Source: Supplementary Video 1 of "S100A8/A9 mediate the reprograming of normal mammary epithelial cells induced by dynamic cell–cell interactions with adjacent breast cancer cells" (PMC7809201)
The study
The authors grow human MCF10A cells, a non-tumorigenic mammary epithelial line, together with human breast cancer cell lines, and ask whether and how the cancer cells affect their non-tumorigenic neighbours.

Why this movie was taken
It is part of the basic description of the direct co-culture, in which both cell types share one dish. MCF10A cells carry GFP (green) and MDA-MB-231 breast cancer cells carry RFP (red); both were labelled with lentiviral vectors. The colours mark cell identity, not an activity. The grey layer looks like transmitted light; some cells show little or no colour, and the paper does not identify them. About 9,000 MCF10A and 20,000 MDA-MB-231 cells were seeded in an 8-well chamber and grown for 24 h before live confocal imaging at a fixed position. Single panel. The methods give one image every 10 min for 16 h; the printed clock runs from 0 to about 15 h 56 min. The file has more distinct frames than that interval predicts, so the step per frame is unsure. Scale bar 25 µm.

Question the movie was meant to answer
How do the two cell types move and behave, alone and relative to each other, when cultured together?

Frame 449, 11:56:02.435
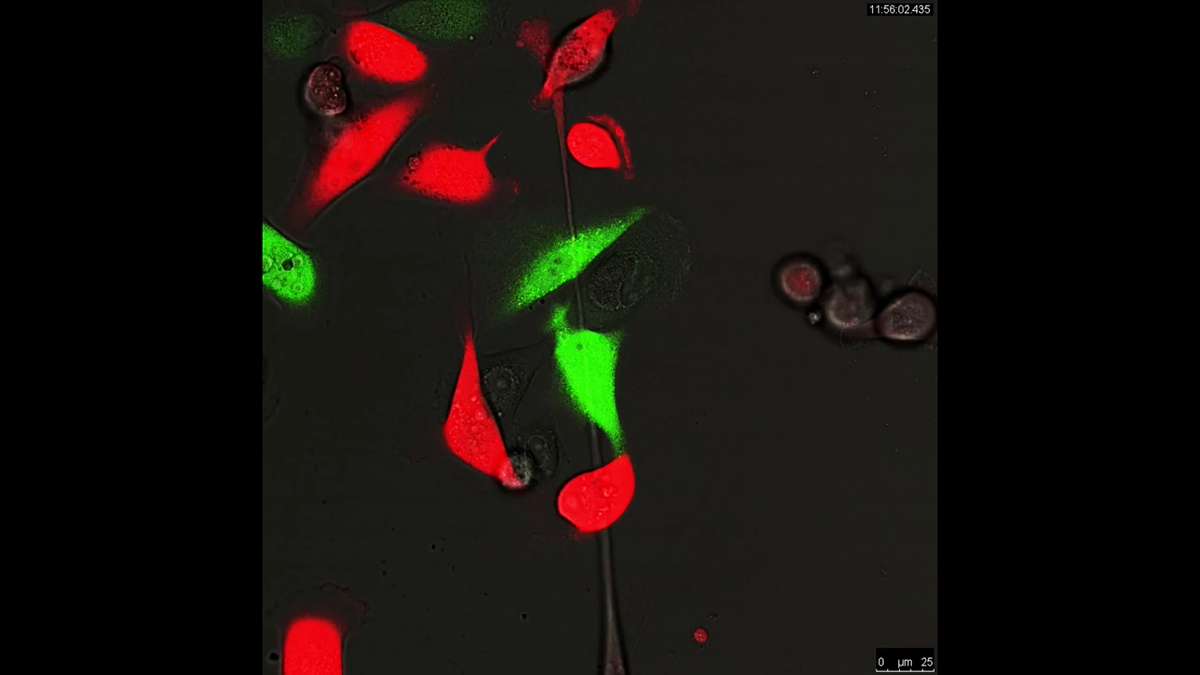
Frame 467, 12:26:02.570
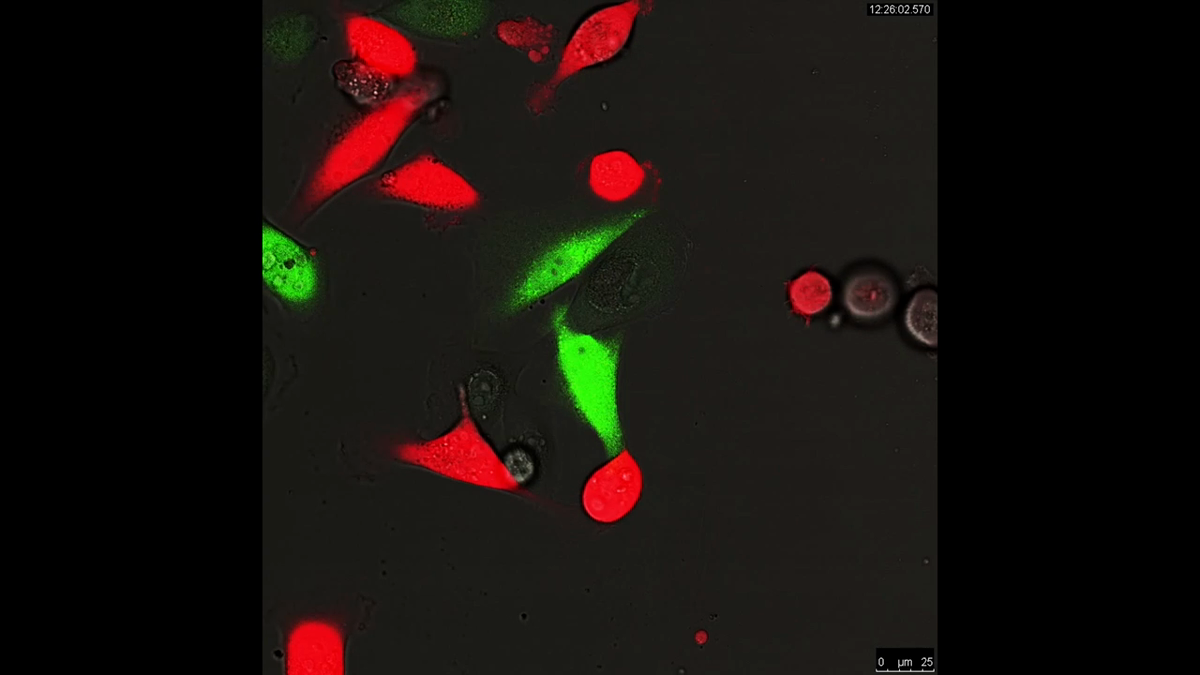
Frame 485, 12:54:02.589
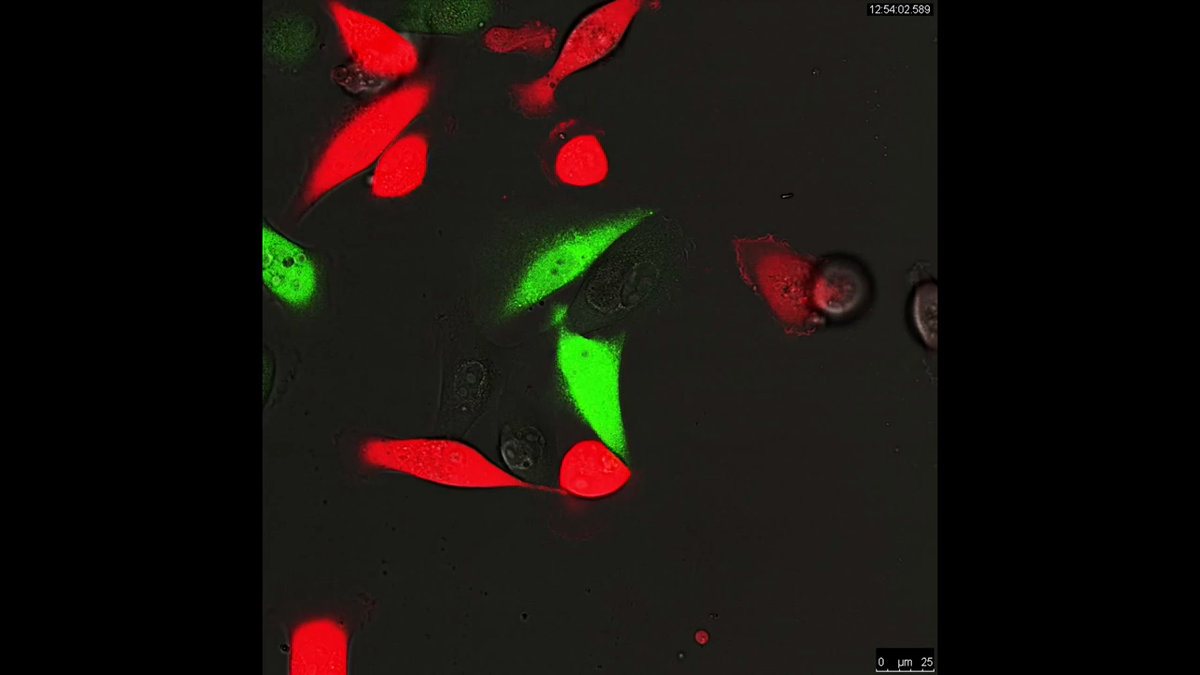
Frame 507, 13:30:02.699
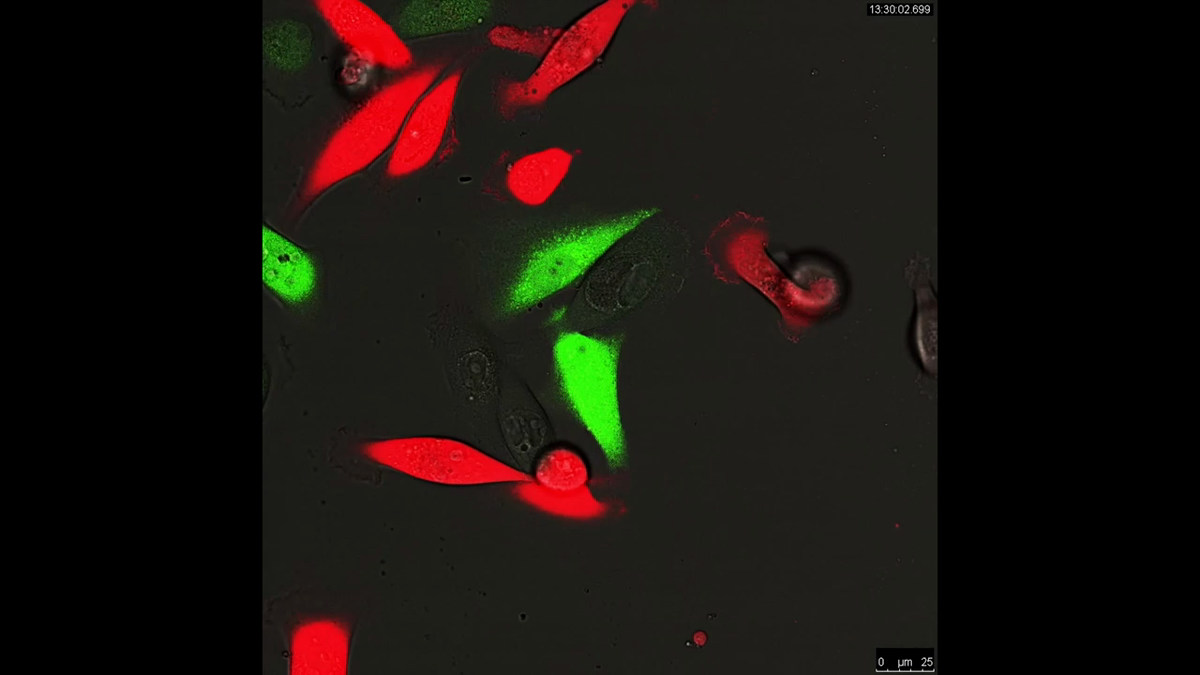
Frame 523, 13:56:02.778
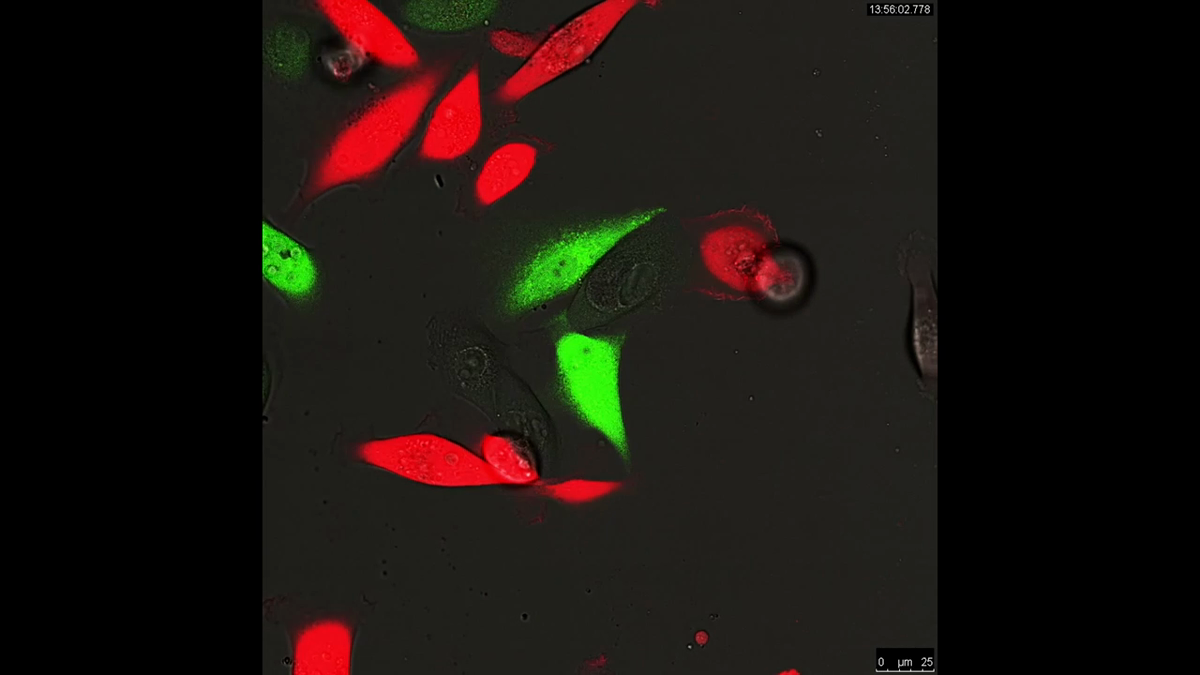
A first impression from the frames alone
A probable severed leading edge survives as a spread, apparently anucleate fragment for hours, then balls up and blebs. A weakly RFP-positive ragged sheet emerges beyond the overlying cell, persists as a separate small piece after the strand is lost (12:10), stays spread until about 14:57 and becomes a blebbing cluster by 15:00 that never respreads. A neighbouring nucleated cell that balls up at the same time does respread. Established knowledge: cytoplasts can adhere, move and bleb. Inference: migration under tension self-generates a cytoplast whose adhesion lifetime is limited. The join is hidden under another cell.

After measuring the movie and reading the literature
Cancer cell stretches, snaps, leaves a moving fragment
In one event, a stretched breast cancer cell very probably snapped in two, and the small end left behind, with no nucleus that could be seen, stayed spread for almost three hours before suddenly rounding up into a blebbing ball.

The observation holds, for one event. The tests that would settle its meaning (nuclear dye, z-stack over the break, death marker) cannot be run on this file.

A weakly red MDA-MB-231 cell stretches for hours until a thin strand joins two parts moving apart. The vacuole-filled body leaves through the bottom of the field, while a lamella at the top crawls upward and slips under a brighter neighbour. From about 11:26-11:30 a ragged dim sheet comes out on the far side of that neighbour, earlier than the reader's start. Between 12:08 and 12:10 the strand disappears, leaving a small blebbing stump.

The join is hidden. The sheet's mean red rises from 50 to 90 over frames 451-461 while the overlying cell stays at 161-168, as loss of tension might cause. This is weak support: the rise begins before the strand is gone and later swings of 66-99 are nearly as large. Brightness also fails to name the parent, since the rounded ball is brighter than the strand cell's body. The main evidence is position and timing. I put a severed end of the strand cell at about 80%, shedding by the neighbour at 11%.

That it lacks a nucleus is inferred. No evident nucleolus appears, though many neighbours show them, and the final ball is about 12 um across.

The piece is not inert. Its active side changes from upper left to the side facing the neighbour, although the centroid is noisy. It is flat at 14:58 and a blebbing ball at 15:00. The neighbour rounds at 15:02 and respreads; the fragment does not in the 56 min left. Death and detachment cannot be told apart.

Counts are small. Of four strand losses followed in two movies, one left a large spread fragment. Two of two spread pieces in the main movie ended as blebbing clusters, but the origin of the second is unseen. None of the three other movies shows the full sequence; the two in vivo ones cannot.

The source paper says parts of lamellipodia may remain as vesicles; I did not find this event described or marked. The kind is known: blebbisomes, also from MDA-MB-231 at about 11 um, arise when an attached part of a retracting cell stays on a nanotube that is severed. Perturbed dendritic cells rupture into motile cytoplasts through competing protrusions. What may be left as new is an advancing protrusion cut off in an undrugged cancer cell and spread for 2 h 48 min. A general 'limited adhesion lifetime' is a hypothesis, not a finding.

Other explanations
1. Fragment shed by the overlying cell, about 11%. For: overlap, a thin fibre running from the fragment towards that cell in frames 461-475, and the ball's high maximum red. Against: lower red while spread, separate movement, emergence in line with the strand. 2. A small whole cell with a hidden nucleus, including a dying one, about 7%. For: one lobe is granular and dense, the ball is first 15-16 um across, and the ending looks like apoptosis. Against: no evident nucleolus over 3 h, small final volume. 3. Pre-existing debris or projection artefact, about 2%. Against: nothing visible there before about frame 430, then it spreads and moves. For the ending: death versus detachment, perhaps by the neighbour's movement over it, cannot be separated; the neighbour's visible rounding comes after the collapse, so it was not first.

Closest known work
Nearest, opened in passages: PMC11906356 (blebbisomes, 2025). Large blebbing vesicles without a definable nucleus, also from MDA-MB-231 (average 10.9 um), formed by a single retraction event in which an attached part stays joined by a membrane nanotube that is severed; motile, and can undergo apoptosis. Same: cell line, size, tether and severing, blebbing. Left as possibly new: the piece was an advancing lamella opposing the body, it stayed flat for 2 h 48 min, and it rounded abruptly. Opened in passages: PMC7265309 (dendritic cells): competing protrusions rupture cells into motile cytoplasts after nocodazole or loss of Lfc. Differs: cell type, perturbation, confinement. Abstracts only, not opened: PMC4552846 (anucleate fragments cut by microneedle bleb), PMC7842913 (BepC, failed rear retraction and fragmentation), PMC12341899 and PMC6841717 (enucleated cells migrate).

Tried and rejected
Total red of the fragment as proof of continuity: rejected, part is hidden and segmentation before frame 451 takes in other parts of the scene. Red profiles across the strand: contaminated by neighbouring cells, unusable. Parent by brightness alone: rejected, thickness confounds it and the ball is brighter than the parent. Brightening as a sharp step at the break: rejected, it starts earlier and later swings are similar. Centroid as proof of reversal: too noisy. Simultaneous rounding of the neighbour: rejected, one step later. 'Adhesion lifetime is limited' as a rule: rejected, one traced event plus one of unknown origin. Videos 3 and 4 as negative controls: rejected.

